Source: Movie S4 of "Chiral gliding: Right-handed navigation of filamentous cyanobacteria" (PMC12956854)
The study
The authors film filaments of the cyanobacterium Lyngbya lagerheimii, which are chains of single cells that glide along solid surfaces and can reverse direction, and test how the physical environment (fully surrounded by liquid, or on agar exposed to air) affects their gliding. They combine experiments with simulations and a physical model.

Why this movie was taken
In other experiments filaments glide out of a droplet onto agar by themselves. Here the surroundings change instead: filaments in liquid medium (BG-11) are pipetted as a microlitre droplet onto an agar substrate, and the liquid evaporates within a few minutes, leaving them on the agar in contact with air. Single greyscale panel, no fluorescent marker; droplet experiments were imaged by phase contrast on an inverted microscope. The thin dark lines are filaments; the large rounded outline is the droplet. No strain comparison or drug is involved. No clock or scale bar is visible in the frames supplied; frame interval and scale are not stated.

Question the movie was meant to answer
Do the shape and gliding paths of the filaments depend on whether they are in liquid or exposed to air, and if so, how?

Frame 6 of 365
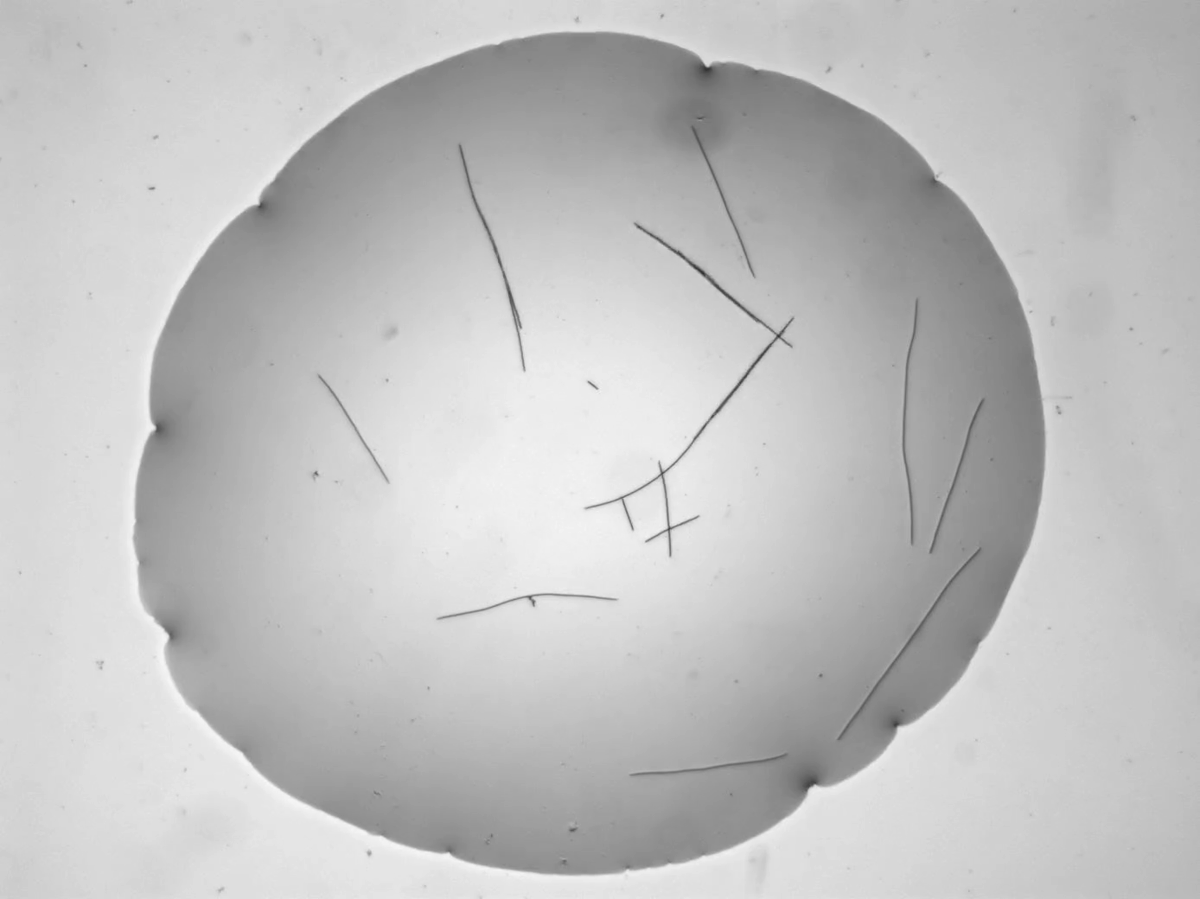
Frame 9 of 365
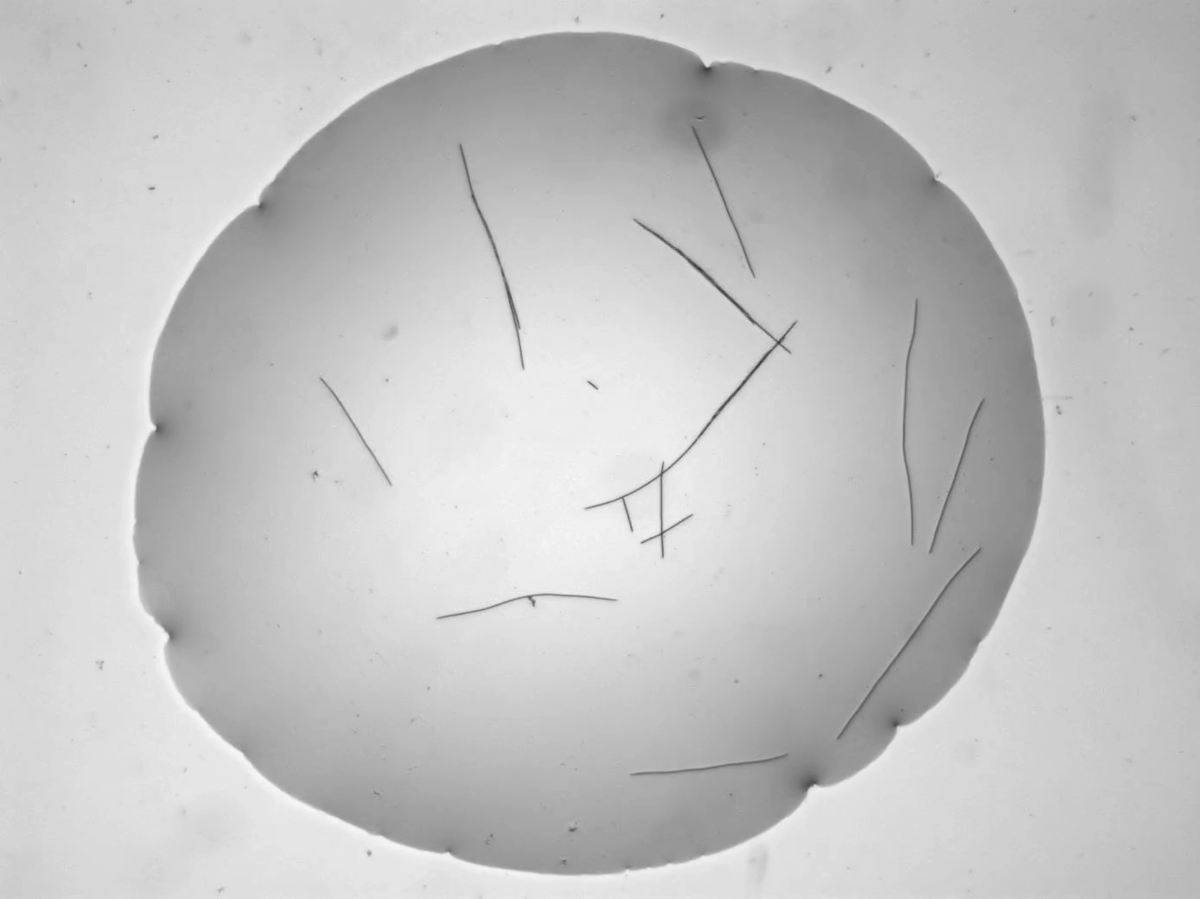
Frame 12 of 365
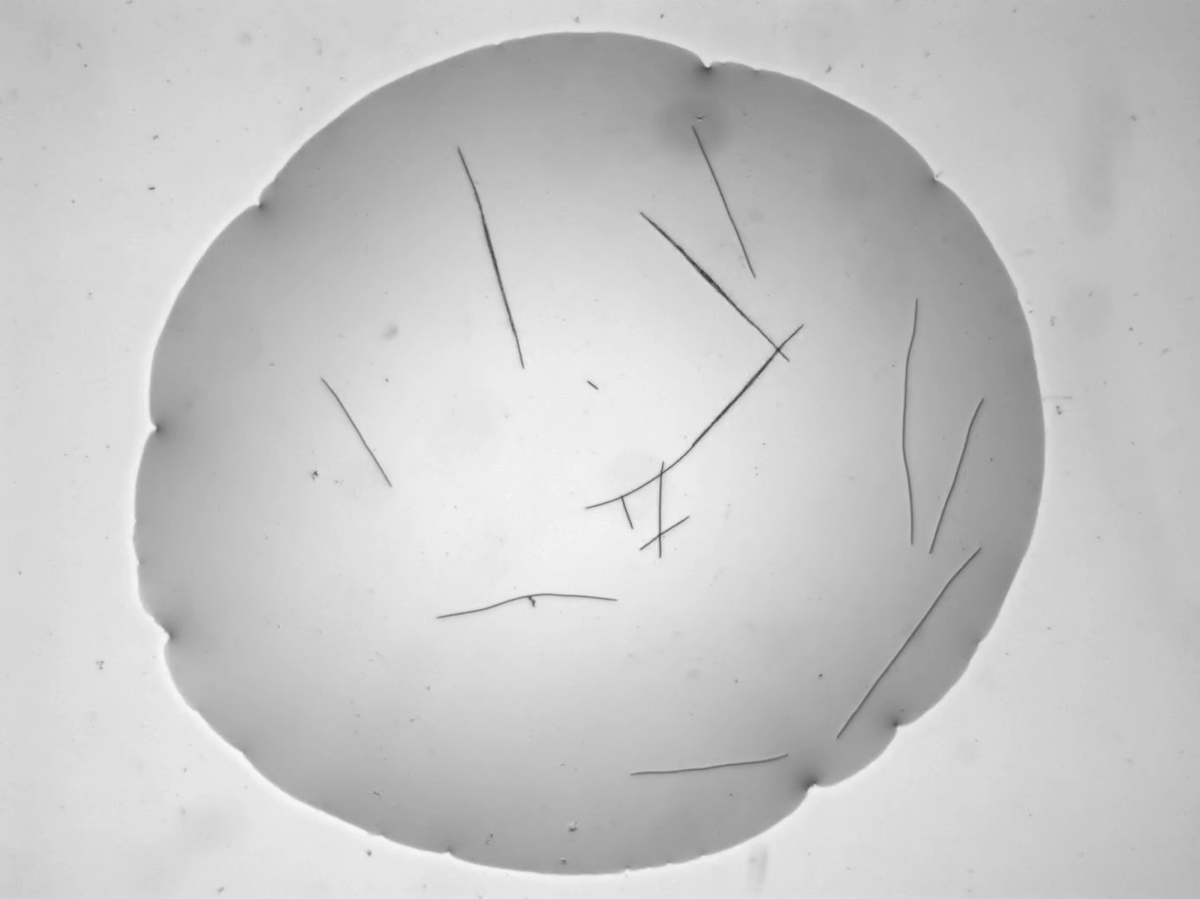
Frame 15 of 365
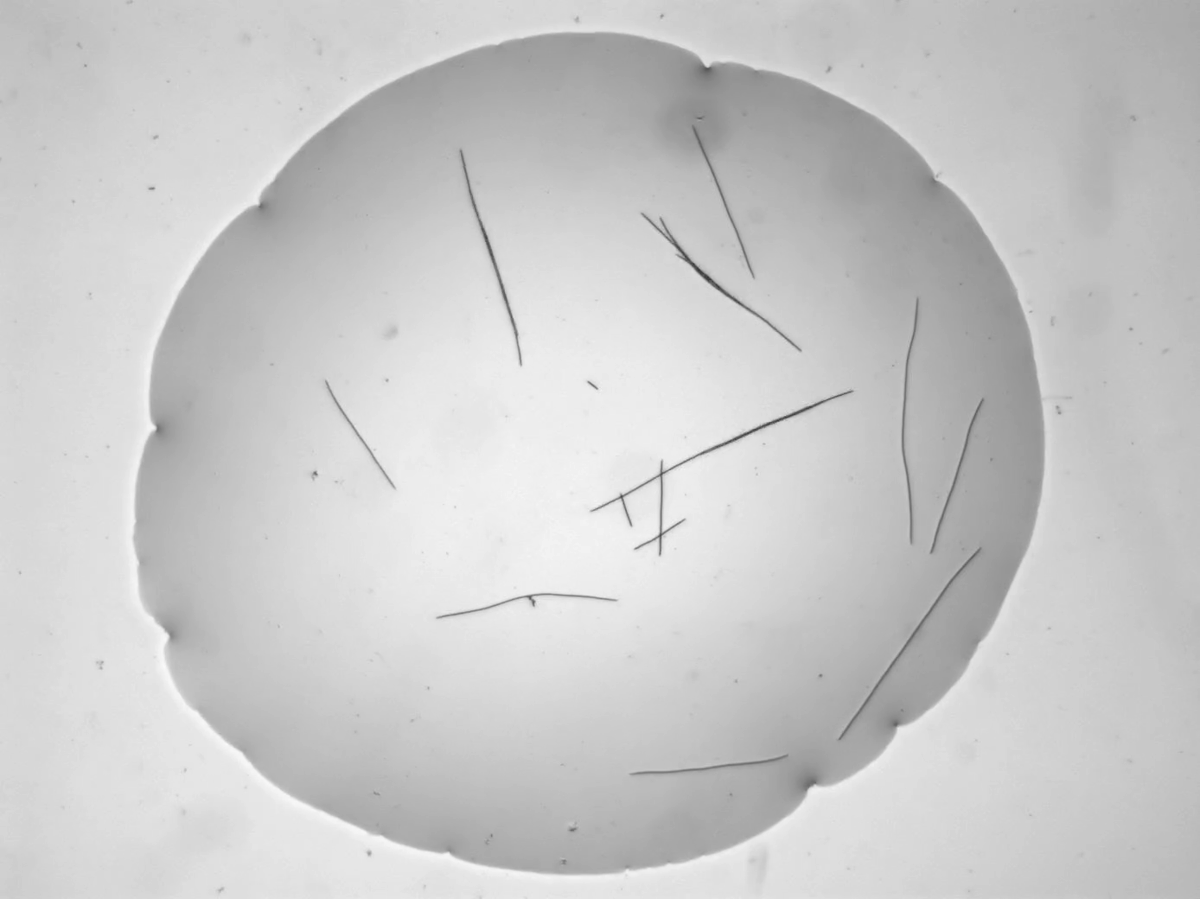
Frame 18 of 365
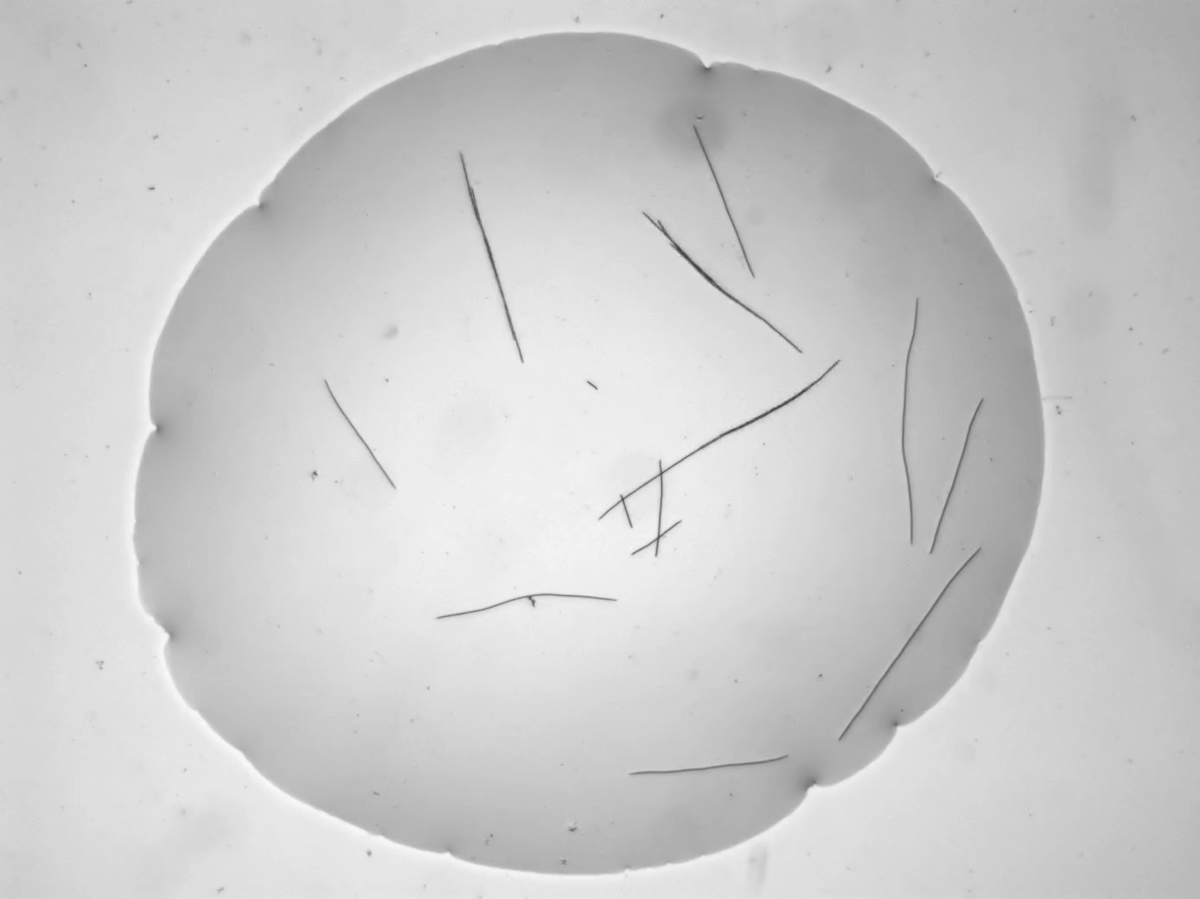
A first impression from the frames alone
Bundles bend back and forth in liquid while singles do not, like a sliding-filament beating machine. Frames: the diagonal bundle bends one way, straightens, bends again and reverses (15-38), with free tips peeling and closing, while isolated singles stay still. After exposure, bundles lengthen and partners leave in opposite directions (102-148). Inference: partners pushing in opposite directions while stuck together would create internal shear and repeated bending, similar in principle to sliding microtubules in a cilium. A rolling bent bundle or weak flow is an alternative.

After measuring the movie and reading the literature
Touching filaments slide and wobble in liquid
In one drying drop, two of three groups of touching cyanobacterial filaments wobbled while seven lone filaments stayed almost still, but a lone gliding filament in another movie wobbled too and one sliding pair hardly did, so the cilium-like picture is not supported.

What cannot be tested comes first: there are three bundles in one drop, partner polarity in liquid is unknown, the frame rate is too low to resolve a beat, and no lone filament glides in this drop while it is wet.

Two of three bundles do swing. The diagonal and central bundles change their bow by a median of about 1.9% and 1.7% of length per frame, against 0.04-0.12% for seven of seven isolated filaments. It is plain in raw frames, and stage drift is negligible. The third, the near-left pair, changes only 0.23% per frame.

The first reader proposed that opposed partners shear the bundle and make it beat like a cilium. Sliding is real in two of three bundles: the near-left pair shortens from 241 to 196 px overall while still wet as its inner tips pass through the overlap, and one diagonal tip retracts about 2 px per frame late on. In the central bundle I could not measure it.

Sliding and swinging do not go together clearly. The cleanest sliding pair hardly swings. The diagonal bundle swings in frames 21-30 with almost no net sliding, and less when it later slides steadily. One window speaks the other way: its strongest swings, frames 11-20, coincide with a large fitted tip motion, though edge detection is poor there. In Movie S1 a lone gliding filament also flips its bow within single frames, median change 1.16% per frame, about 60% of the bundle value; that is one filament in a different setup. The paper itself mentions head and tail oscillation. The still singles here are a poor control, because they are not gliding until the film passes, in line with Methods. The largest central swing occurs as its tip stops crossing the other bundle.

My reading, about 55%: moving, weakly held filaments wobble, and hooking and release enlarge it. This cause is inferred. Shear-driven bending keeps 25%.

A smaller lead is that touching filaments move before isolated ones. Against it, some singles start only 15-25 frames after exposure, one shifts about 11 px while wet, and a lone filament in S1 glides in liquid, as do filaments inside the S2 drop. I give it 15%.

Gliding along each other is already stated in PMC11499643. What is left as new is a description of three small bundles. Of the source figures, Fig. 1 and Fig. 2 were viewed; Fig. 2E is this movie and does not discuss them.

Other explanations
1. Opposed partners stuck together make shear and repeated bending (first reader). For: partners slide; near-left partners part along opposite directions; the diagonal's strongest swings (frames 11-20) coincide with a large but noisy inner-tip slope. Against: near-left slides without comparable swinging; S1 swings with no partner; no resolvable period; strong swings in frames 21-30 without net sliding. Polarity in liquid unknown. 25%.
2. Rotation of a permanently bent filament about its axis, seen in projection. For: the paper reports clockwise axial rotation at 0.8 um/s. Against: that implies a turn of order 30 s (inference from filament thickness), while S1 flips and returns within one frame and the diagonal alternates frame to frame. 10%.
3. Evaporation flow or drift. For: the small crossed filaments near the centre are also displaced, though they touch the central bundle. Against: seven singles across the drop barely move and specks at the field's edges are still. A local flow at the deeper centre is not excluded. 8%.
4. Tracing artefact. Against: swings are obvious in raw frames. About 2% for existence; amplitudes do carry error.

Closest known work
Nearest opened: PMC11499643 (passages) states that many filamentous cyanobacteria glide along solid surfaces or each other, citing Pfreundt et al. 2023 (Trichodesmium; not found in the searches, not opened). Same: filament-on-filament gliding. Differs: no swinging of small bundles in the passages read. 
PMC12956854 (source, opened): same movie; head-tail oscillation of single hydrated filaments; small bundles not discussed. 
PMC12286601 (passages): Fluctiforma gliding, reversals, imaged bundles, buckling and plectonemes in single filaments; no bundle swinging in the passages read. 
PMC11178357 (title and opening only): self-buckling of gliding filaments. 
PMC8728166 (title and opening only): theory of two clamped, motor-driven microtubules; free bundles here are not clamped.
Left as new: only the description of 3 small bundles in one wet drop, 2 with measured sliding and 2 with clear swings, beside 7 nearly still singles.

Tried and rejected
A first tracing with boxes failed for singles near the drop edge (s_d) and for s_a, whose box caught a neighbour; redone with narrow bands. Automatic overlap-edge detection was noisy in the diagonal bundle, so its sliding rates are approximate. Not measured: partner sliding in the central bundle, beat period in any bundle, exact glide-onset frame per single. Whole-drop flow, stage drift and tracing artefact were considered and rejected as main causes. S2, S5 and S9 were viewed but gave no clean pair in liquid to measure.

